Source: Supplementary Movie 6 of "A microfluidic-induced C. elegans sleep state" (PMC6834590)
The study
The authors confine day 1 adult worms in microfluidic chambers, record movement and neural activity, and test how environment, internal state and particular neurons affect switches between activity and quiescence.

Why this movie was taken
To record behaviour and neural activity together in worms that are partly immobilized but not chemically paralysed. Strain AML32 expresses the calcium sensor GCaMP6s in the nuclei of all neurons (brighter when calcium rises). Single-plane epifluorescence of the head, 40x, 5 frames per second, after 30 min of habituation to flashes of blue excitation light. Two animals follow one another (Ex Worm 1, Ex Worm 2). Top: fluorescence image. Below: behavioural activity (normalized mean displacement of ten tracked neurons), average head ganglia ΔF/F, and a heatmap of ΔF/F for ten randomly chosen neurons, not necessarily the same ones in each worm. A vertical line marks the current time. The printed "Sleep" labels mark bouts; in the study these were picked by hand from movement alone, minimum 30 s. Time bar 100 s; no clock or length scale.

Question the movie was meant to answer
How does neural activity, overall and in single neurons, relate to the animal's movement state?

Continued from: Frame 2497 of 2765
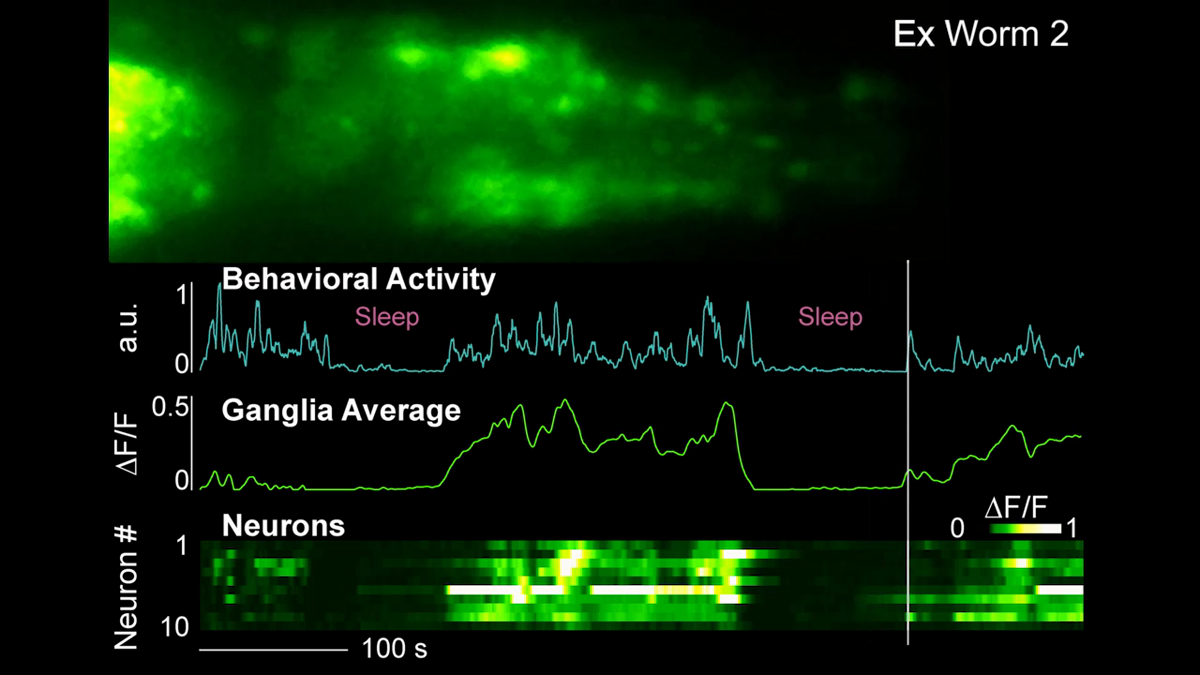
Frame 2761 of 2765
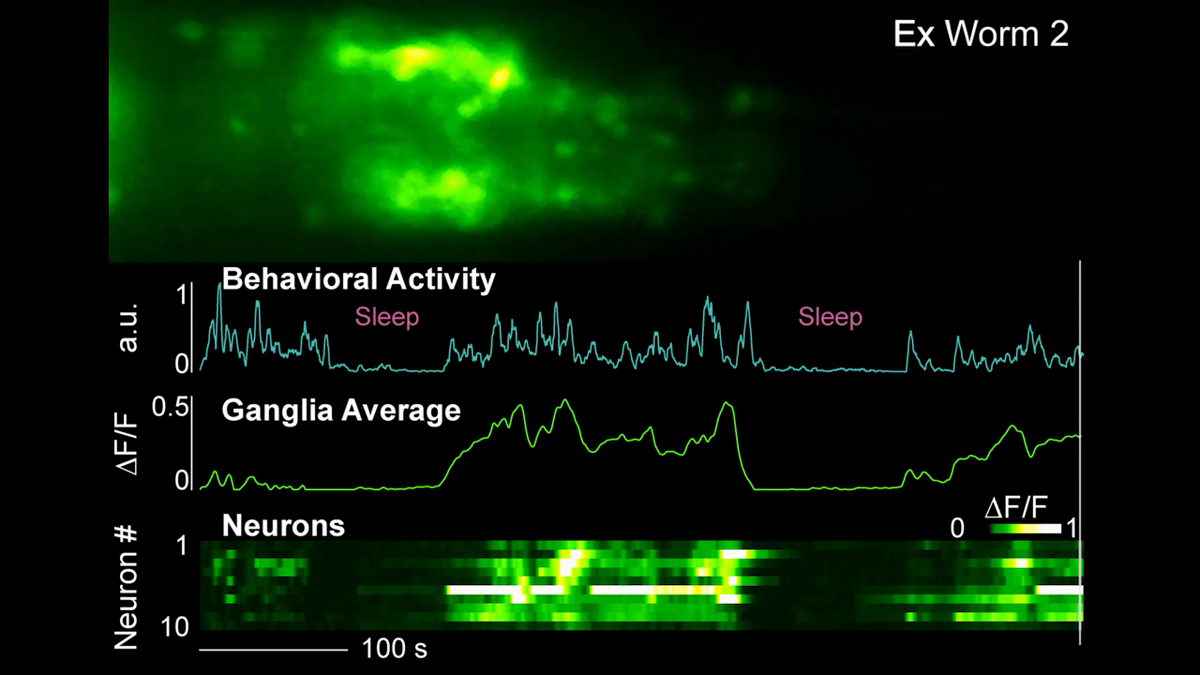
The worm completes its arousal in two steps, then switches between the awake neural groups seen before sleep. After the waking pull, displacement falls back, reaching near zero for about 15 s, and the bright ganglion nucleus dims. A lower-row heatmap neuron stays weakly active, however, and the average remains just above baseline, so this pause is not a full return to the silent sleep state. At about 506–508 s the head withdraws again, the same ganglion nucleus brightens, displacement and the average jump almost together, and the gut leaves view.

The average climbs to nearly 0.35 at about 549 s as upper heatmap neurons join, and small nuclei ahead of the ganglia are bright shortly afterwards. They then fade as the head briefly advances near 560 s and the average dips below 0.2. At about 565 s, some 90 s after waking, the first-waking neuron jumps to maximum as a nucleus at the front of one ganglion brightens strongly. This supports their being the same cell, and repeats the earlier handover, which also came as the head was extended. Mutual inhibition or a shared link to posture could explain it. That cell therefore marks one recurring awake state, not waking itself.

By the end the ganglia have shifted toward the nose, so head shortening may add brightness.

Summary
Head ganglia integrate sensory input and drive muscles. Nuclear GCaMP6s reports their calcium with a lag, and ΔF/F also carries some effects of focus, crowding and baseline choice. In Worm 1, three nuclei bright at the start faded, then a few neurons held high calcium from about 61 to 192 s and again from 208 s, through bursts, lulls and repeated head advances. Another group took over near 255–290 s, and the ganglia average then fell to baseline by about 300 s. Movement stopped near 328 s, and the worm slept until about 425 s with one sampled neuron still active. On waking it pushed its head forward, then neurons were recruited in stages. The earlier pair returned near 487 s, and extra neurons joined during some head withdrawals.

Worm 2 moved vigorously with a low printed average but bright ganglia, then slept from about 88 to 165 s. It woke into a high-calcium period with shifting neuron groups, fell from near-peak activity to near silence at about 358–375 s, and slept again. It woke near 475 s with weak recruitment, and fuller activity followed from about 507 s.

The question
The movie answers this partly. The ganglia average stayed near baseline in all three sleep bouts (before frame 1051; between frames 1753 and 1855; frames 2251–2485) and rose around every waking. The relation is not one-to-one: the average was also near zero, with dim nuclei, during awake movement in Worm 1 (frames 445, 703), and high while the head was nearly still (frames 1207, 2251). Worm 2's low average before its first bout is less secure, because its ganglia then looked as bright as they did after waking, when ΔF/F was about 0.3. Single neurons differed: most fell silent, one in Worm 1 stayed active through sleep, and others held calcium across many movements or joined only some withdrawals (frames 1207–1363). Two animals, ten sampled neurons each, a single focal plane and unidentified cells prevent general or causal conclusions.

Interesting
1. Ganglion activity began to fall before movement stopped in all three bouts, by roughly 15–30 s, although at Worm 2's first bout this shows in the brightness of the nuclei rather than in the average. The head advanced around each shutdown. In larvae, forward-command PVC neurons activate the sleep neuron RIS, possibly at transitions between forward and reverse states (PMC7053779), so forward drive could help start sleep here too. Confidence is moderate, because advancing nuclei may dim through defocus. Volumetric imaging with a calcium-insensitive reference, and silencing of PVC or reversal neurons, would test this.

2. Awake neuron groups recurred before and after sleep, in Worm 1 even in the same order (three nuclei, then front, then rear), and in Worm 2 the same neuron returned. Groups often alternated, but in Worm 1 they also fired together (near 520 and 565 s), so strict mutual inhibition is unlikely there. I am fairly sure of the recurrence but unsure of the mechanism. Identify the cells with NeuroPAL, then activate or inhibit one group while recording the other.

3. One neuron in Worm 1 switched on some 45 s before sleep, was strongest mid-bout, halved while the worm was still immobile, and persisted about 30 s past waking. It could be sleep-promoting, like RIS, but its timing matches sleep only loosely. Confidence is low: one bout, with no equivalent sampled in Worm 2. Image labelled RIS across many bouts, then silence it.

